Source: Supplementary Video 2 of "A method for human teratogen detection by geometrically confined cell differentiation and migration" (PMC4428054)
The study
The authors grow human pluripotent stem cells as circular colonies, 1 mm in diameter, on Matrigel islands. The surrounding surface is passivated with Pluronic to limit outgrowth. They develop these colonies as an in vitro test for compounds that disturb embryonic development, using a medium with Activin A, BMP4 and FGF2 to induce mesoendoderm.

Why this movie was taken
It is the no-induction control (frames labelled "No induction"), to be compared with induced colonies. The colony is kept in basal STEMdiff APEL medium without the induction factors and without any test drug. The single panel shows about one quarter of one colony, with cell-free substrate outside its edge. Imaging is phase contrast with a 10X objective; there is no fluorescent marker. The exact stem cell line is not stated for this movie. Images were taken every 20 min for 3 days, played at 20 frames per second; the printed clock runs from 0 to 72 hr. Scale bar 100 µm.

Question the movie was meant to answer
How do the cells at the edge and in the interior of the colony behave over three days without induction factors?

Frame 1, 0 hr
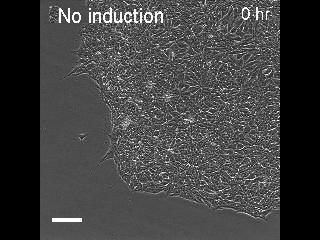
The colony is a packed sheet of human pluripotent stem cells held on a Matrigel island. Integrins anchor its cells to laminin-rich matrix, while E-cadherin junctions, coupled to actomyosin, bind neighbours into an epithelium. Interior cells are hemmed in on all sides; rim cells have one free side, so they alone can push out lamellipodia, but Pluronic beyond the island gives them little to grip. In other work, Activin, BMP4 and FGF2 drive such cells through an epithelial-to-mesenchymal transition toward mesoendoderm, often strongest near the colony border. Here those factors are withheld, so the movie asks what proliferation, adhesion and crowding do by themselves.

At 0 hr the sheet is already confluent, with no open gaps and cells too crowded for most borders to be resolved. Some interior cells look elongated and locally aligned, perhaps from packing. The margin is mostly smooth and concave between anchored corners, consistent with tension along a cohesive edge. A few rim cells extend tapered protrusions outward, and one small isolated body, probably a stray cell, sits on the bare substrate, so passivation limits attachment without abolishing it. Phase contrast cannot report identity; pluripotency is assumed from the culture, not shown.

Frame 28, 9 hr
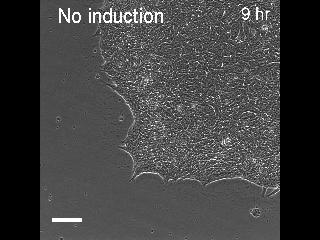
The colony is pulling itself inward, with cohesion and contractility overcoming rim adhesion. Retraction was fast, then slowed: well over half of the nine-hour loss of area came in the first 3 hr, and the visible footprint is now about 20% smaller. The side margin has withdrawn by roughly 50-75 µm and much of the lower margin by 60-100 µm. A small clump that touched the lower rim at about 1 hr has since stayed put while the sheet moved away from it, so this is true retraction and not stage drift.

While the rim pulled in fastest, from about 1 to 4 hr, many round phase-bright bodies appeared, mostly along the colony border, and most were gone by 5 hr. They are probably cells rounding up or dying as they lost grip, though loose bodies settling on the sheet would look similar. By 3 hr the lower margin had broken into small scallops, which merged into fewer, wider arcs strung between pointed anchors, some barely moving since about 4 hr. Probably actomyosin, coupled through E-cadherin, tensions the free edge, while surviving integrin adhesions pin the points. In other work, human pluripotent colonies are ringed by a contractile actin fence joining large edge adhesions [PMC6802214].

The interior stays closed and still shows much of its elongated, streaky texture. No cells are seen migrating out. The stray cell on the bare substrate rounded up within about the first hour, kept its place until about 3 hr and was then lost, so its attachment was real but weak.

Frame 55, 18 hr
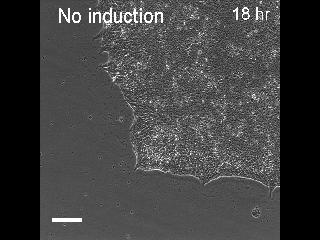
The colony has almost stopped shrinking and is now mainly losing its weakest anchors. The deepest parts of the concave arcs have hardly moved since 9 hr, so inward tension and adhesion are probably near balance. Between about 13 and 16 hr, the points around the lower corner let go and snapped back roughly 40 µm, and their arcs merged into a straighter edge. This stepwise release fits focal adhesions failing one at a time, each loss passing load to the remaining points; several on the lower and upper side margins still hold. The rim cells stay joined, and none migrates out.

Inside, from about 13 hr, the even, streaky texture gives way to finer grain with shifting phase-bright patches, most persistent near the lower corner. With little room to spread, proliferating cells are probably crowding, thickening or piling up locally. Rounded dividing or dying cells could look similar, so this is not evidence of differentiation.

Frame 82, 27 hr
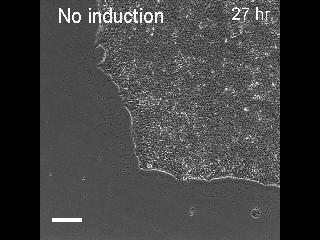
The colony has stopped contracting as a whole and is now smoothing its rim, probably because cohesive tension and cell crowding are closely matched. At about 20 hr the longest lower anchor let go and drew in by roughly 40 µm, and a few round phase-bright bodies sat at that spot for about the next hour. The next point blunted between about 22 and 24 hr, while a larger phase-bright cluster appeared on it from about 21.5 hr and faded by 24 hr. At both places cells were perhaps rounding as the rim lost adhesion, although debris resting there would look similar.

The deep parts of the arcs did not follow inward. Stretches near these points, and an arc on the upper side margin that filled between 25 and 27 hr, shifted slightly outward, so rim cells can still spread locally, probably onto remaining Matrigel. One tight notch persists between two upper anchors, and no cells scatter from the edge.

Inside, the patch near the lower corner has faded to a more even grain, which weakens my suggestion of lasting pile-up there; transient rounding or local thickening fits better. Proliferation may be raising density, but individual divisions are not resolved.

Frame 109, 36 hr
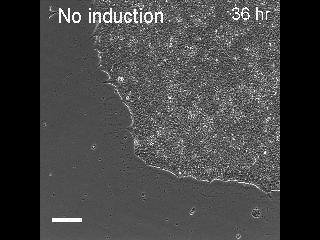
The colony is holding its area while its rim remodels anchor by anchor, so contraction and rim-cell spreading are still nearly balanced. The tight upper notch opened out mainly because its lower anchor weakened: the point pulled back by about 15-20 µm at 31 hr, partly re-extended at 32-33 hr and was lost by 35 hr. The floor of the bay hardly moved until about 35 hr, when it filled outward slightly and a rounded body sat in it.

Rim cells also built anchors. Toward the far end of the lower margin, a point grew outward by about 30 µm between 29 and 32 hr, then largely drew back by 34 hr; a sharp spike formed lower on the side margin at about 35 hr. The sharp lower corner gave way after about 33 hr and rounded. The lower margin did not move as one: it drew in by about 10 µm near that corner, held along its middle and advanced by about 20 µm at the far end, where cells probably spread onto residual Matrigel.

Fine spikes and small new scallops appeared along the side margin from about 33 hr, so adhesions are still being formed and lost. The rim cells stay joined. A few round bright bodies lie in and against the side margin at 31-36 hr; they could be dividing, dying or shed cells, or loose debris. The interior stays closed, with bright patches that come and go, and looks slightly brighter overall than at 27 hr, perhaps from denser packing.

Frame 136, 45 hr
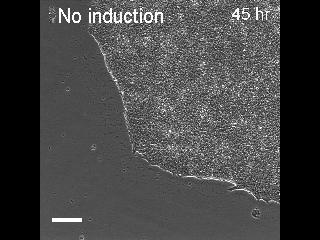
The colony is still trading anchors for a straighter rim, but the far half of its lower margin is now gaining ground, so spreading is locally beating contraction. On the side margin, the spike anchor formed at about 35 hr held until about 41 hr and had gone by 42 hr. The point drew in by roughly 30 µm, while the concave stretch below it had filled outward by about 15-20 µm, leaving a taut, nearly straight edge ending at a re-sharpened lower corner. Load probably shifted to that corner's adhesions as the cells around the lost anchor were pulled into line.

Farther along the lower margin, rim cells advanced by about 20-30 µm, and by about 40 µm toward the far end, mostly between 38 and 42 hr, then slowed. Bodies on the substrate stayed put, so this is not drift. The advancing edge has small spikes and scallops and remains joined to the sheet, fitting collective spreading onto residual Matrigel, perhaps aided by crowding from proliferation, rather than cell scattering. Gains there and losses on the upper side margin nearly cancel, so total area has barely changed.

The interior stays closed and fine-grained, and has brightened steadily: its phase brightness above the bare substrate is more than twice that at 18 hr, while the substrate itself is unchanged. Denser or taller packing would do this, but phase contrast cannot tell which. The round bright bodies near the side margin are no longer evident; division and death remain indistinguishable.

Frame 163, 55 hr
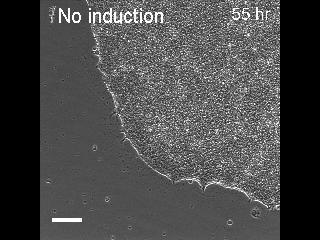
The colony is now expanding along much of its rim, not just locally, so collective spreading has overtaken contraction. The lower corner, which had probably taken on extra load, stayed sharp until about 47 hr, blunted by 48 hr and then rounded off, pulling in by about 15 µm. After 48 hr, rim cells along the middle of the side margin advanced roughly 25–35 µm behind a changing fringe of spikes and scallops. Bodies on the substrate held position, so this is not drift.

On the lower margin, the small notch healed by 47 hr. A new point then grew outward by about 35 µm between 50 and 55 hr, while the arcs beside it held or edged forward. So anchors are not only remnants left by retraction; rim cells also build them, probably by lamellipodia gripping residual Matrigel or matrix they have deposited.

The rim stays joined, with no visible scattering, and the interior remains closed. Proliferation could be supplying pressure, but it is unresolved.

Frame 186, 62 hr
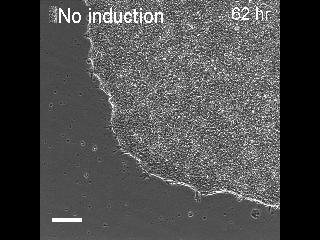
The colony is still expanding as a joined sheet, with rim cells filling the spaces between anchors rather than letting contraction reopen them. Much of the side margin moved outward by about 15–30 µm and the arcs of the lower margin by about 20–30 µm, while the large body resting below the lower margin stayed put. By 57 hr, rim cells had made a new angular corner lower on the side margin, and the edge beside it kept advancing.

The point built before 55 hr barely advanced. A second small point appeared beside it by 57 hr, but the arc between them filled by 61 hr, leaving one blunt apex with fine processes at 62 hr. The anchor was thus absorbed by advancing neighbours, not torn loose; probably lamellipodia bridged across while junctions spread the load. The far end of the lower margin hardly moved, so local grip still varies.

No cells scatter and the interior stays closed, so migration and growth pressure cannot be separated here.

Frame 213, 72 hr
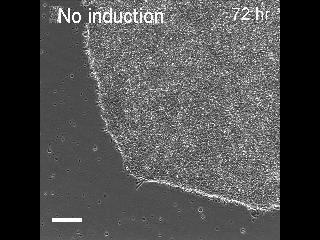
The colony ends the three days still expanding as one cohesive sheet, with rim cells filling concave stretches until the margin is nearly straight. On the side margin, the bay filled by about 30–40 µm between 62 and 72 hr. The lower-margin arc beside the blunt apex filled mostly by 65 hr, advancing 25–30 µm, while the apex barely moved. A fine process briefly projected there at 65 hr and was gone by 67 hr, so the advancing neighbours absorbed the point. The rim also reached the large stationary body, which argues against drift.

Rim cells meanwhile built a sharper lower corner, mostly by 67 hr, which then held with spikes; residual Matrigel or cell-deposited matrix probably anchors it.

Small bodies on the substrate are more numerous and some sit against the rim, perhaps shed or dying cells, but no cells visibly migrate away. Without induction, then, the edge contracts, pauses and respreads while the interior stays closed. This shows sustained cohesion; it does not prove pluripotency or rule out differentiation.

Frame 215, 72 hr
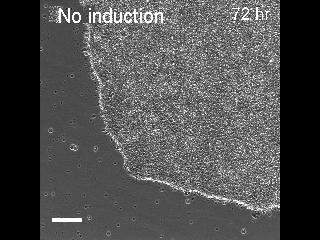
The colony is essentially holding its outline over this last stretch, about 40 min at one image every 20 min, which is too short to show its slow spreading. The one clear change is at the lower corner, where a fine straight process reaching roughly 35 µm beyond the rim was gone by the next image, while the cells behind it drew in only slightly. Probably its tip lost grip on the passivated surface and the process retracted, so such spikes can be brief probes and are not necessarily load-bearing anchors. A process that had detached or folded back would look similar.

Several bodies on the bare substrate appear or vanish from one image to the next, while others, including the large one against the lower rim, stay put. Many are therefore loose and drifting, so where they came from, the colony or elsewhere, cannot be read from their positions. The rim stays joined and the interior closed.

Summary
The colony behaves as a cohesive sheet whose outline is set by a contest between contraction, anchorage and spreading. Probably actomyosin, linked across cells by E-cadherin, pulls the rim inward, while integrin adhesions hold it and rim lamellipodia extend it. From 0 to 9 hr contraction won, fastest in the first 3 hr: the side margin withdrew by about 50-75 µm, much of the lower margin by 60-100 µm, and the visible area fell by about 20%. Many round phase-bright bodies appeared along the border at about 1-4 hr and then cleared, and the edge became arcs strung between anchors. The area bottomed at about 18 hr, roughly 24% below the start, and then changed little until about 48 hr while anchors failed in steps, new ones formed, and part of the lower margin advanced 20-40 µm, mostly at 38-42 hr. After 48 hr much of the rim spread collectively, bringing the visible area back to about 96% of its 0 hr value. By 72 hr the middle of the side margin lay beyond its 0 hr position, but parts of the upper side and lower margins had not fully recovered. The interior stayed closed, lost its elongated, streaky texture mostly between 12 and 18 hr, and from about 27 hr grew steadily brighter in phase contrast. Proliferation may have fed the expansion, but divisions were not resolved.

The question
Without induction, edge cells retract, hold and then respread as one joined front; none was seen migrating away. Compare 0 with 18 hr for retraction, and 18, 45, 62 and 72 hr for respreading. Interior cells stay packed, with transient bright patches (18 hr) and an even, brighter texture later (45-72 hr), and no lasting gaps or folds. The paper's induced colonies, untreated or given Penicillin G, also contract in the first 9-18 hr, so that phase is not a consequence of leaving the factors out. They differ afterward: by about 24-27 hr edge cells spread out and separate from the rim, and by 55 hr a thick, folded band lies inside it. Neither happens here. The movie answers the question clearly for the edge but only partly for the interior, where crowding and phase contrast hide individual movement, division, death and layering. It shows one quarter of one colony and reports no cell identity.

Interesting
1. Contraction reverses to spreading. A guess is that the change of medium at the start raised contractility or loosened rim adhesions, with later growth pressure or renewed migration; the early burst of round bodies and the similar contraction of induced colonies fit a shared handling response. Withdrawal of ROCK inhibitor is less likely: a later protocol for the same assay removes it after at least 3 hr and starts differentiation the next day [PMC5561212]. The reversal is certain, its cause unknown. Test with traction force microscopy, myosin or ROCK inhibition, a sham medium change and mitotic block.

2. Rim cells build new anchors (29-32, 35 and 50-55 hr) and later lose or absorb them, and the middle side margin passes its starting line. This could mean residual Matrigel beyond the rim, fading passivation or cell-deposited matrix. I am confident of the remodelling, less so of the substrate. Test with labelled laminin, fibronectin staining and live paxillin reporters.

3. Interior elongation gives way to an unaligned grain by about 18 hr, and brightness above the bare substrate then rises more than threefold by 72 hr. It could reflect compaction into a denser, taller or layered epithelium, or partly a change in phase optics with thickness. Confidence is moderate for a structural change, low for its type. Test with confocal sections of nuclei and ZO-1, density counts, and OCT4, SOX2 and Brachyury staining to check identity.

